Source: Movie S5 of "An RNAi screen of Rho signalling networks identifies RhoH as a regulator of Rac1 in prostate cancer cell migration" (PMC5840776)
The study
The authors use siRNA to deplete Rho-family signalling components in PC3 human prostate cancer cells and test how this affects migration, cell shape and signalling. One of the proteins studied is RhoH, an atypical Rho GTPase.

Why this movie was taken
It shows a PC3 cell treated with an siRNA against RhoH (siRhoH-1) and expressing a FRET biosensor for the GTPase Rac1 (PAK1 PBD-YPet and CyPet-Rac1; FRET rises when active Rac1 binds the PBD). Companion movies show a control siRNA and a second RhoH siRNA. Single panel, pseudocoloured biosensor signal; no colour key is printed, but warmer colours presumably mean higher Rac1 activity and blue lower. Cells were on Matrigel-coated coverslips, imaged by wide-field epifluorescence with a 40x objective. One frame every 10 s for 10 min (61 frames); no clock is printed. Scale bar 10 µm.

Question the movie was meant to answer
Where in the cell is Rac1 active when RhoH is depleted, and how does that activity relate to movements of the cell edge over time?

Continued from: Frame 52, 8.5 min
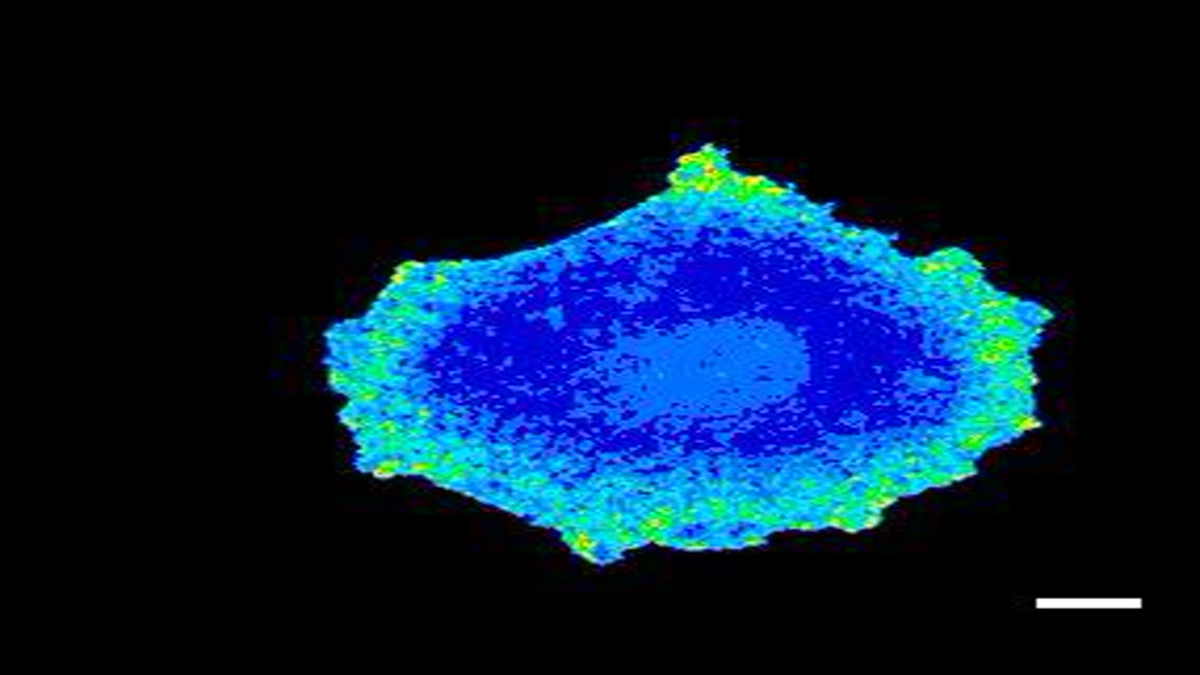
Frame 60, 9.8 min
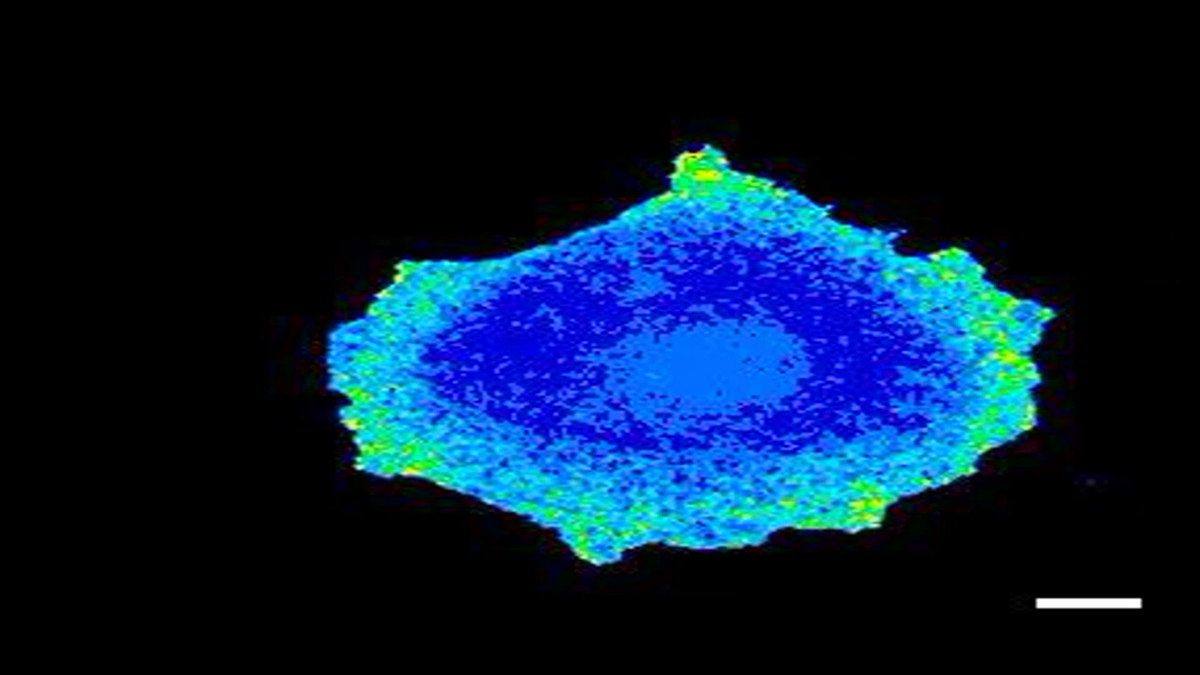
Rac1 activity on the right now persists at the scale of a region but not of a spot. The margin below the right-hand corner stays active throughout, with the strongest patches moving within it and concentrating midway down by 9.7-9.8 min. Repeated GEF loading around a group of adhesions could maintain such a zone while GAPs end each pulse. This stretch rounds out slightly at most, and the small pointed corner beneath it looks blunter in the last frame, too late to confirm retraction.

The lower left corner regains a broad patch by 9.0-9.2 min, then fluctuates. Its recurrence supports a re-excitable site. The lower right corner rises late, and the top protrusion remains active while its shoulder fades, again without lengthening.

Where Rac1 stays low the edge continues to give way. The left corner, now dim, has returned to about its starting position, and the rim beside the bottom corner sinks a little further. Rac1 thus flickers at recurring corners, and the cell makes no lasting net advance: activity seems to help hold or slowly move an edge, but not to drive a sustained protrusion.

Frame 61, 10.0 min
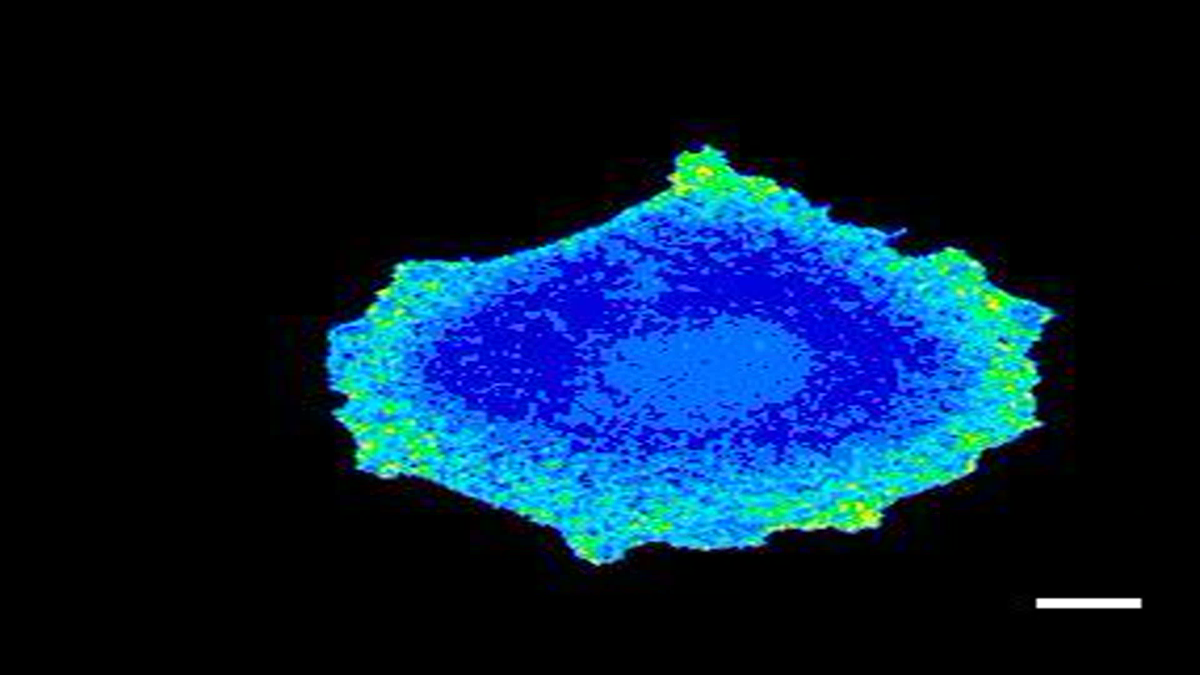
Rac1 activity shows no lasting change in this last interval, and the cell ends with its active margin and nearly the same outline as in the previous frame. At the lower left corner, high FRET splits into scattered spots over the same region, while the shoulder of the top protrusion gains small patches again. These shifts are no larger than the earlier frame-to-frame flicker, so they fit continued GEF and GAP turnover, or ratio noise in thin cytoplasm, better than a new signalling event.

The small corner beneath the active right-hand margin is pointed again, so its blunting at 9.8 min was not the start of a retraction.

Across ten minutes, the cell gains almost no new ground and loses about 3% of its area, mostly at corners and margins that lost Rac1 early. Local Rac1 and local edge motion are nevertheless loosely linked: stretches tend to creep outward when their rim is active and slip back when it dims, by a micrometre or less. High Rac1 alone does not guarantee advance, as the top protrusion and right-hand shoulder show, so adhesion, tension or retrograde flow probably limits it. One RhoH-depleted cell cannot show whether RhoH loss causes this weak output.

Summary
GEFs load Rac1 with GTP at the membrane and GAPs switch it off. In other cells, active Rac1 drives Arp2/3-dependent actin assembly that pushes the edge outward, with adhesions giving traction.

This RhoH-depleted PC3 cell keeps active Rac1 in a broad marginal band around a low-reading body, without one dominant front. FRET is strongest at 0.0 min, falls by about a quarter within 10 s, and the margin average drifts down to about half on the display scale by 10.0 min. The control and second RhoH-depleted cells also drop at the start, so imaging or bleaching probably contributes. On top of this decline, activity flickers at recurring sites: the top protrusion at 1.3-1.8 min and again around 8 min, the lower left corner near 2.2 and 9.0 min, and the right-hand margin late. The edge moves little but not randomly. The lower right margin (0-3 min), right-hand tip (3.5-4.0 min) and upper left corner withdraw by about a micrometre as they lose Rac1, while the left corner and the smooth lower left margin creep out while their rims are active (about 1.3-6 min), then slip back. The cell gains under 1% of its area and loses about 3%.

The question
Where: active Rac1 lies around most of the margin, concentrated at corners and protrusions, and the smooth concave edge beside the top protrusion stays low. Relation to movement: along the whole edge, Rac1 in the outermost 1-2 µm and edge velocity rise and fall together, moderately (correlation about 0.4), with Rac1 level with or trailing the edge by about 20 s. This resembles Rac activity coupled to protrusion with little delay in another carcinoma line [PMC10724141]; other work found Rac1 rising before protrusions [PMC8942371]. The link is weaker deeper in the cell, so ratio errors at a thin, moving edge may inflate it. The top protrusion and right-hand shoulder stay active without advancing, so Rac1 is not sufficient. In the companion movies, the control cell keeps Rac1 mainly on one side, advances there into about 12% new area and withdraws opposite, whereas the second RhoH-depleted cell, with Rac1 at several ends, also gains under 1%. A loss of polarised, productive Rac1 would fit, but with one cell per condition this is only a suggestion.

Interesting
Rac1 fires repeatedly at the same corners and protrusions. Adhesions there may retain GEFs. I am moderately sure of the recurrence but unsure of the cause; imaging paxillin with the sensor, then inhibiting focal adhesion kinase, would test it.

The concave edge between the top protrusion and upper left corner stays smooth, low in activity and almost motionless throughout. A contractile actin arc with RhoA activity could exclude Rac1. I am confident of the pattern, less so of the mechanism; a RhoA sensor, myosin labelling and ROCK inhibition would test it.

The rim beside the bottom corner, in front of a low-FRET pocket, sinks until about 3 min while dim, creeps back out as its Rac1 rises to about 6.3 min, and sinks again after it fades by about 7.7 min. This suggests that Rac1 holds the edge against tension. I am fairly sure of the sequence, though the movement is under about a micrometre; switching Rac1 on and off locally with light would test cause. The pocket itself could be a zone of high GAP activity or a thick fold that lowers the ratio; a volume marker and a binding-dead sensor would separate these.

